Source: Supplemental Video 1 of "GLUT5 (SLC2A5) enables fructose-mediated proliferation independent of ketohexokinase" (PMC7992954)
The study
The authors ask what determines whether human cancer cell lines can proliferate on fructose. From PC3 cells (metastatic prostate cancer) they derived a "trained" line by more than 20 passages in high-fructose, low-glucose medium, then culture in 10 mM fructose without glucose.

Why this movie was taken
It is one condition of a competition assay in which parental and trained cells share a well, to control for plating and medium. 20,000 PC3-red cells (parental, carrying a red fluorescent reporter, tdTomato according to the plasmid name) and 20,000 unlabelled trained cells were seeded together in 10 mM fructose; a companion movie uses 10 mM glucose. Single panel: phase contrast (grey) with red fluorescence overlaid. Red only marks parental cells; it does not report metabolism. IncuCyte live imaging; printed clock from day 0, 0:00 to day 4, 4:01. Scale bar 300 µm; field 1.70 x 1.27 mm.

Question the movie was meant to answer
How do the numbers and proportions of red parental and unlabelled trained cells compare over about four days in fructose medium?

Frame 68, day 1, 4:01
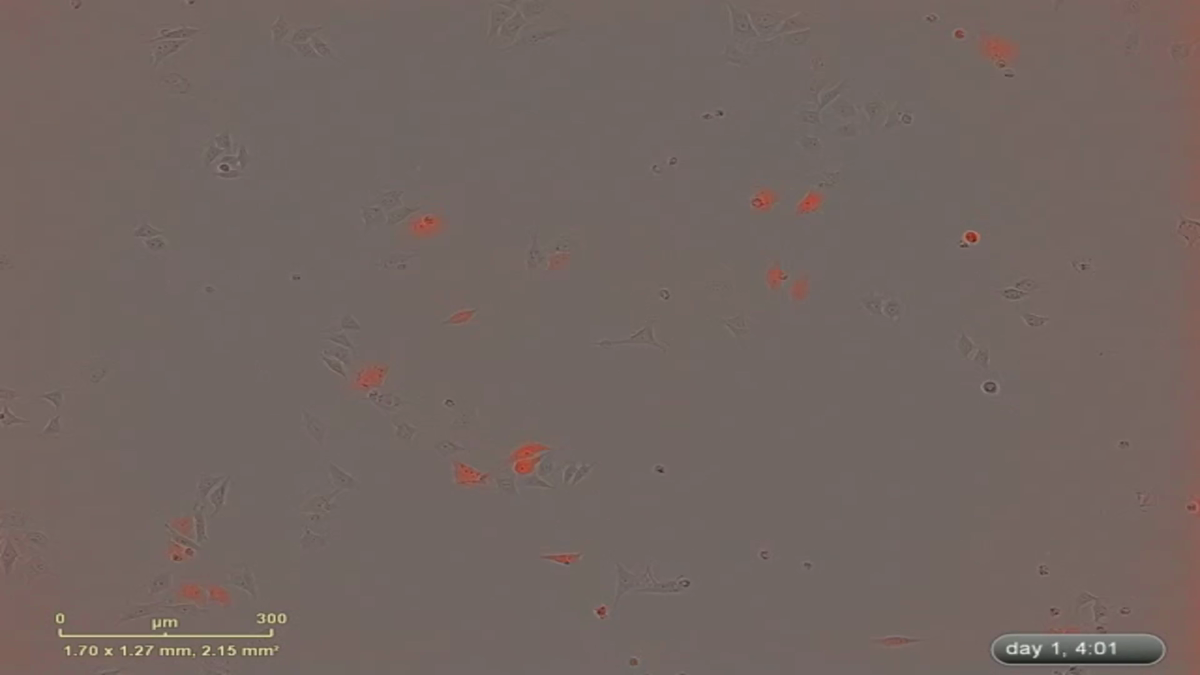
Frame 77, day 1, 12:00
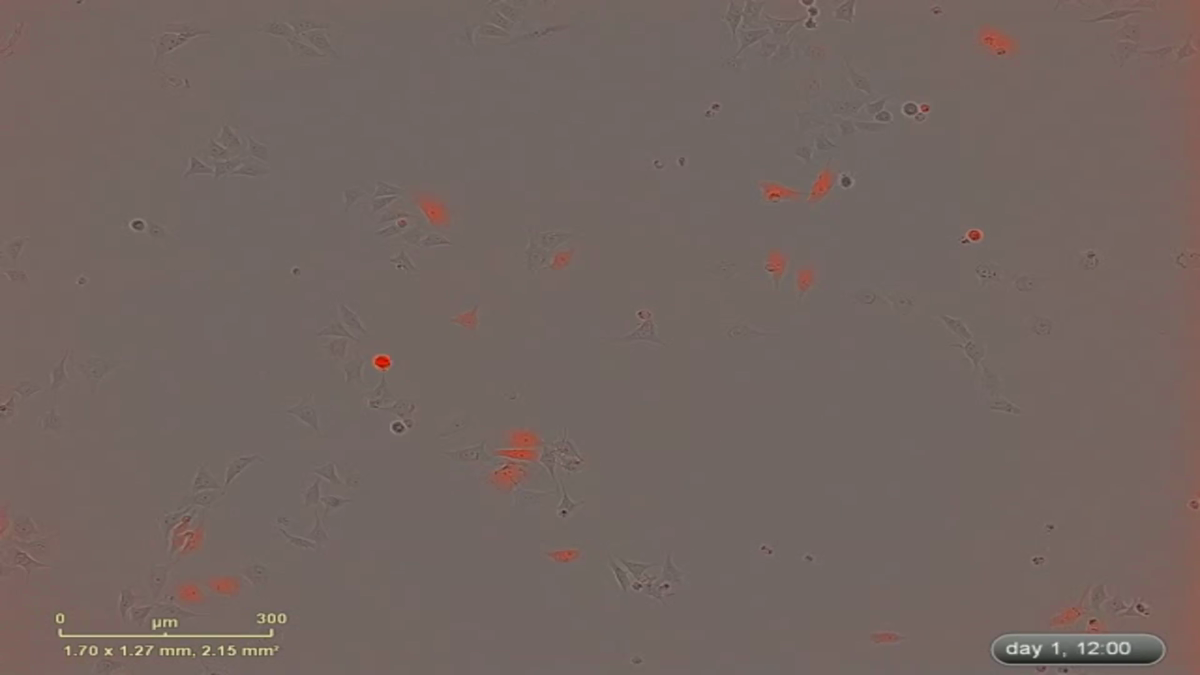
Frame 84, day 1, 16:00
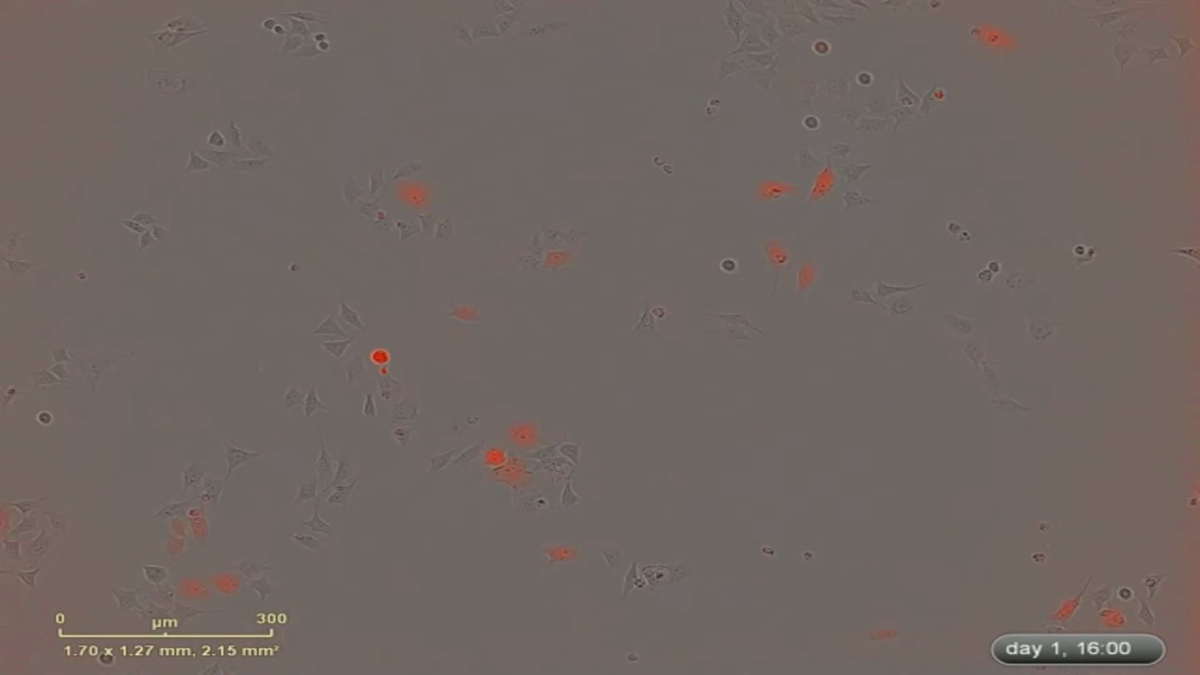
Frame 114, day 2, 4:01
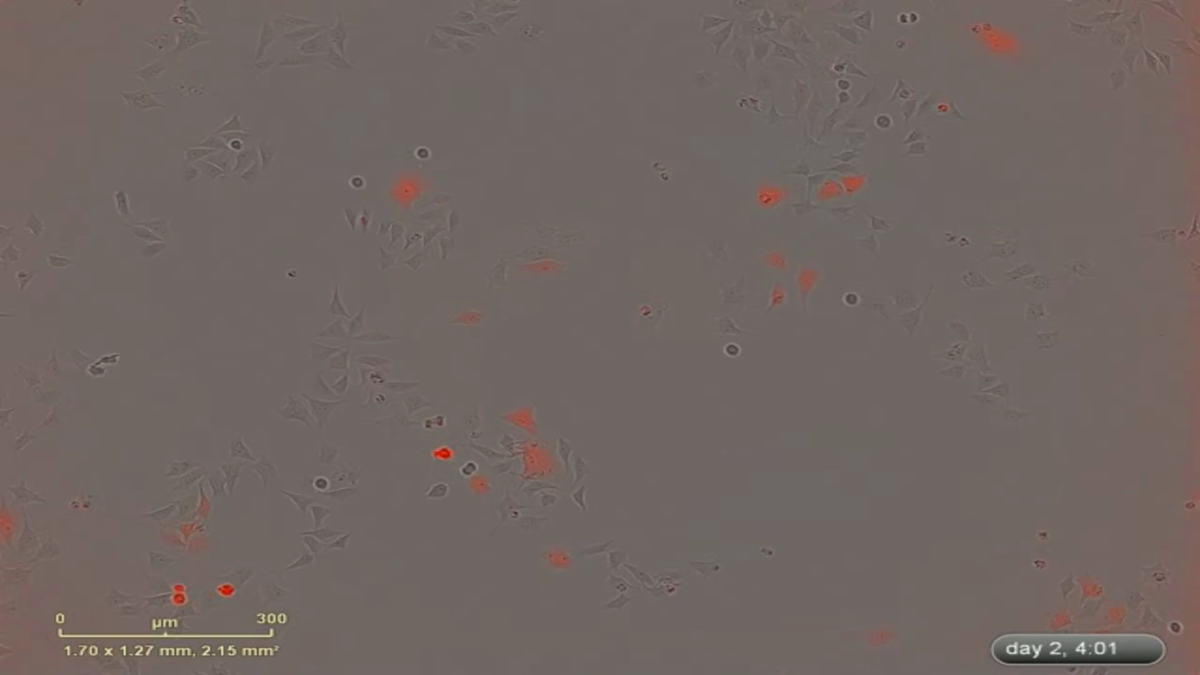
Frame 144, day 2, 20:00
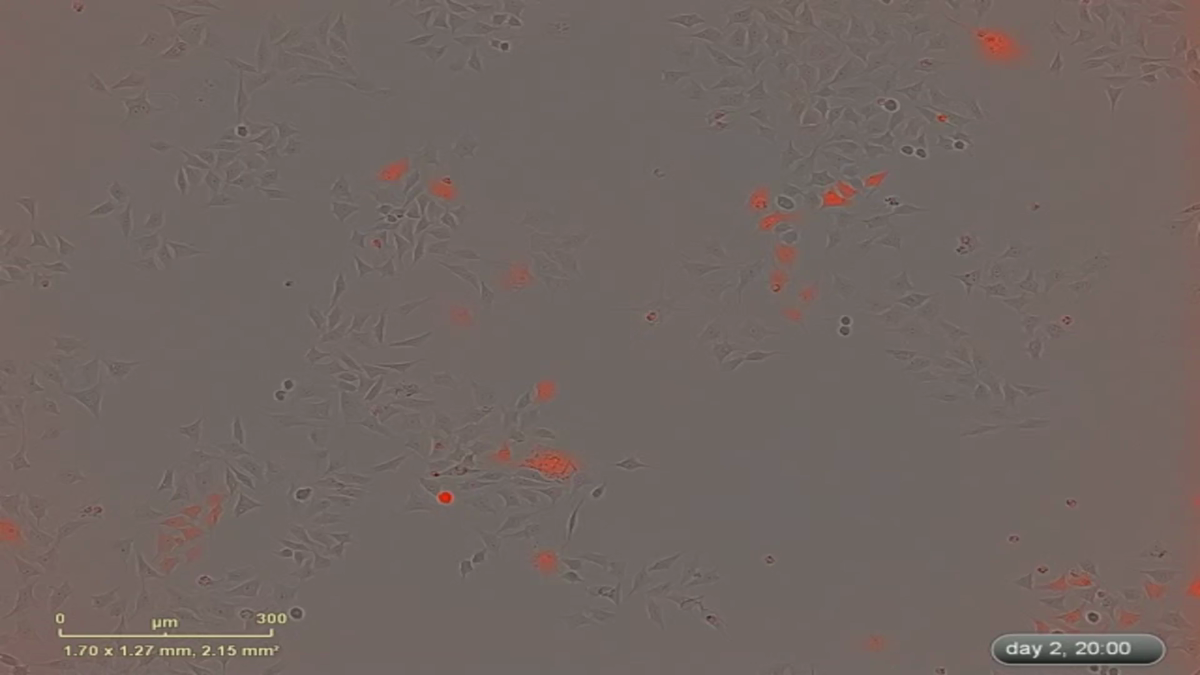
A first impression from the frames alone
An unlabelled trained cell appears to capture a parental remnant and carry it for about three days. During day 1 a drifting dead remnant moves next to a lone elongated trained cell. By day 1, 8:01 to 12:00 it sits on the cell body and shows faint tdTomato. A small labelled body then stays at almost this place to day 4, 4:01, while most early ghosts detach or vanish. Similar small labelled bodies lie inside late trained families, and a parental cell left of the upper-right family shows a round inclusion around day 3, 8:01. Engulfment of corpses would fit, since PTEN-deficient prostate cancer cells, which include PC3, are known to take up dead-cell debris by macropinocytosis. If trained cells digest dead parental neighbours, the early death wave could feed growth and confound a pure fructose reading. Simple sticking to the surface is not excluded.

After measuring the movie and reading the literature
Tumour cell carries a dead neighbour's red remnant
In a mixed culture on fructose, an unlabelled fructose-adapted cancer cell, one of seven such cases in the field, picks up a small red-glowing dead body that stays on or beside it for days, but the movie cannot show whether the body was swallowed or used as food.

Whether the remnant is inside the cell cannot be tested in this 2D movie, and my image-texture test for contact was uninformative. What follows rests on position, colour and sight.

Parental PC3 cells do not grow on fructose, and in the first day many round up and leave dark remnants. One joins a lone unlabelled trained cell. That cell shows no red through day 1, 4:01. At day 1, 8:01 a dark ring-shaped body touches it, and 4 h later the body is clearly red. By eye it touches or overlaps the cell in 15 of 15 exposures up to day 3, 8:01. Living parental cells keep constant brightness, so display scaling is not the cause.

Two details change. The body stays near its place only until day 2, 20:00, then moves about 100 um. And the carrier seems to divide at day 3, 12:00, after which the body lies on or near flat unlabelled cells, with contact unclear for two exposures. Lineage is probable, not shown.

It is not unique. Of 8 long-lived small red bodies, 7 lie mainly on or against unlabelled cells and 1 lay free on the dish. That free body shows that staying put does not need a cell. The glucose movie has 0 such long-lived tracks against 10 fragments in fructose; little dies there, so this fits supply of remnants and says nothing about ability.

Parental origin is likely. Grey dead bodies stay near zero red, with two higher readings (8, 11), while two carried bodies reach 17-48, and one body was bright red before any cell reached it. Against this, floaters just before contact showed no red, and the red peak rises with time, so autofluorescence is not excluded.

Nothing shows feeding. Summed red does not fall in about 64 h here, though another body dims and one breaks up. Parental cells carry inclusions too, so it is not special to trained cells. As a main driver of growth it fails: Fig. 2D shows trained cells growing alone in fructose. A small contribution is untested. The retrieved text and all four figures do not mention remnants; supplementary figures were not available.

Prostate cancer cells are known to scavenge necrotic debris, non-professional cells to engulf dead ones, and glucose-starved winners to ingest neighbours. This is an incidental case of that kind. Z-stacks with a membrane dye, and killed labelled cells fed to both lines, would settle it.

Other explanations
1. Surface sticking without uptake: about 45%. For: arrives from outside, side by side at f80-95. Against: ring form at f178. Not separable.
2. Body stuck to the dish with the cell merely near: about 15%. For: T5 sat free on the dish for at least 12 h; the carried body moved little until f148. Against: it jitters more (about 17 px) than a free grey body (about 3 px in x, 10 in y) and later moves about 70 px.
3. Autofluorescence rather than tdTomato: about 15%. For: no red in floaters f50-65; red peak rises over days. Against: grey bodies at 0-5; T1 red before contact.
4. Several remnants in turn: about 15%; 4 h sampling.
5. Live parental cell taken in (entosis): under 5%; already small and dark.
6. Weakly labelled carrier: under 5%; no red in its outline before contact.
7. Drift or display artefact: excluded.
8. Corpse feeding as main driver of trained growth: under 5%; Fig. 2D shows trained cells growing alone in fructose.

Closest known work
Nearest: PMC7048872 (passages read): macropinocytic breast and prostate lines (LNCaP, DU145) take in necrotic debris and proliferate on it. Same: prostate cancer cells and dead-cell material. Differs: prepared debris, EIPA and growth tests; here bodies of about 17 um, no growth test. PC3 did not come up in the passages read.
PMC5601622 (opened): glucose-starved winners ingest naive cells in mixed cultures and may fail cytokinesis. Close design; victims are live and internalisation was shown.
PMC6695441 (passages read): all 21 normal lines engulfed heat-killed cells, with z-stacks; cites the same for cancer cells.
PMC10907354 (passages read): review of entosis, glucose starvation and tripolar mitosis.
PMC8885815 (passages read): live entrapment with reporter transfer; differs, the recipients themselves gain label.
PMC9385206 (abstract only): RFP resists lysosomal degradation.
Left as new: only the setting, trained PC3 cells on fructose holding parental remnants.

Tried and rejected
Texture test of contact: not diagnostic, because a free body's own surroundings score as high. Linking the body to a ghost before f73: impossible at 4 h sampling. A ghost near (703,365), appearing at f20 near where a red cell was rounded at f12, has no red to f43 (-0.6 to 3.0), so dead parental cells may lose label, identity unproven. Corpse delays or blocks the carrier's division (in my first draft): dropped, since up to 3 of 7 associations include division-like rounding. Tripolar mitosis at f185: the red lobe may simply be the remnant. Rising peak as a sign of uptake: summed red is roughly flat after f80. Late glucose counts: false hits from dim confluent cells. A dark star-shaped object near the division site by f208 shows no obvious red and was not pursued.

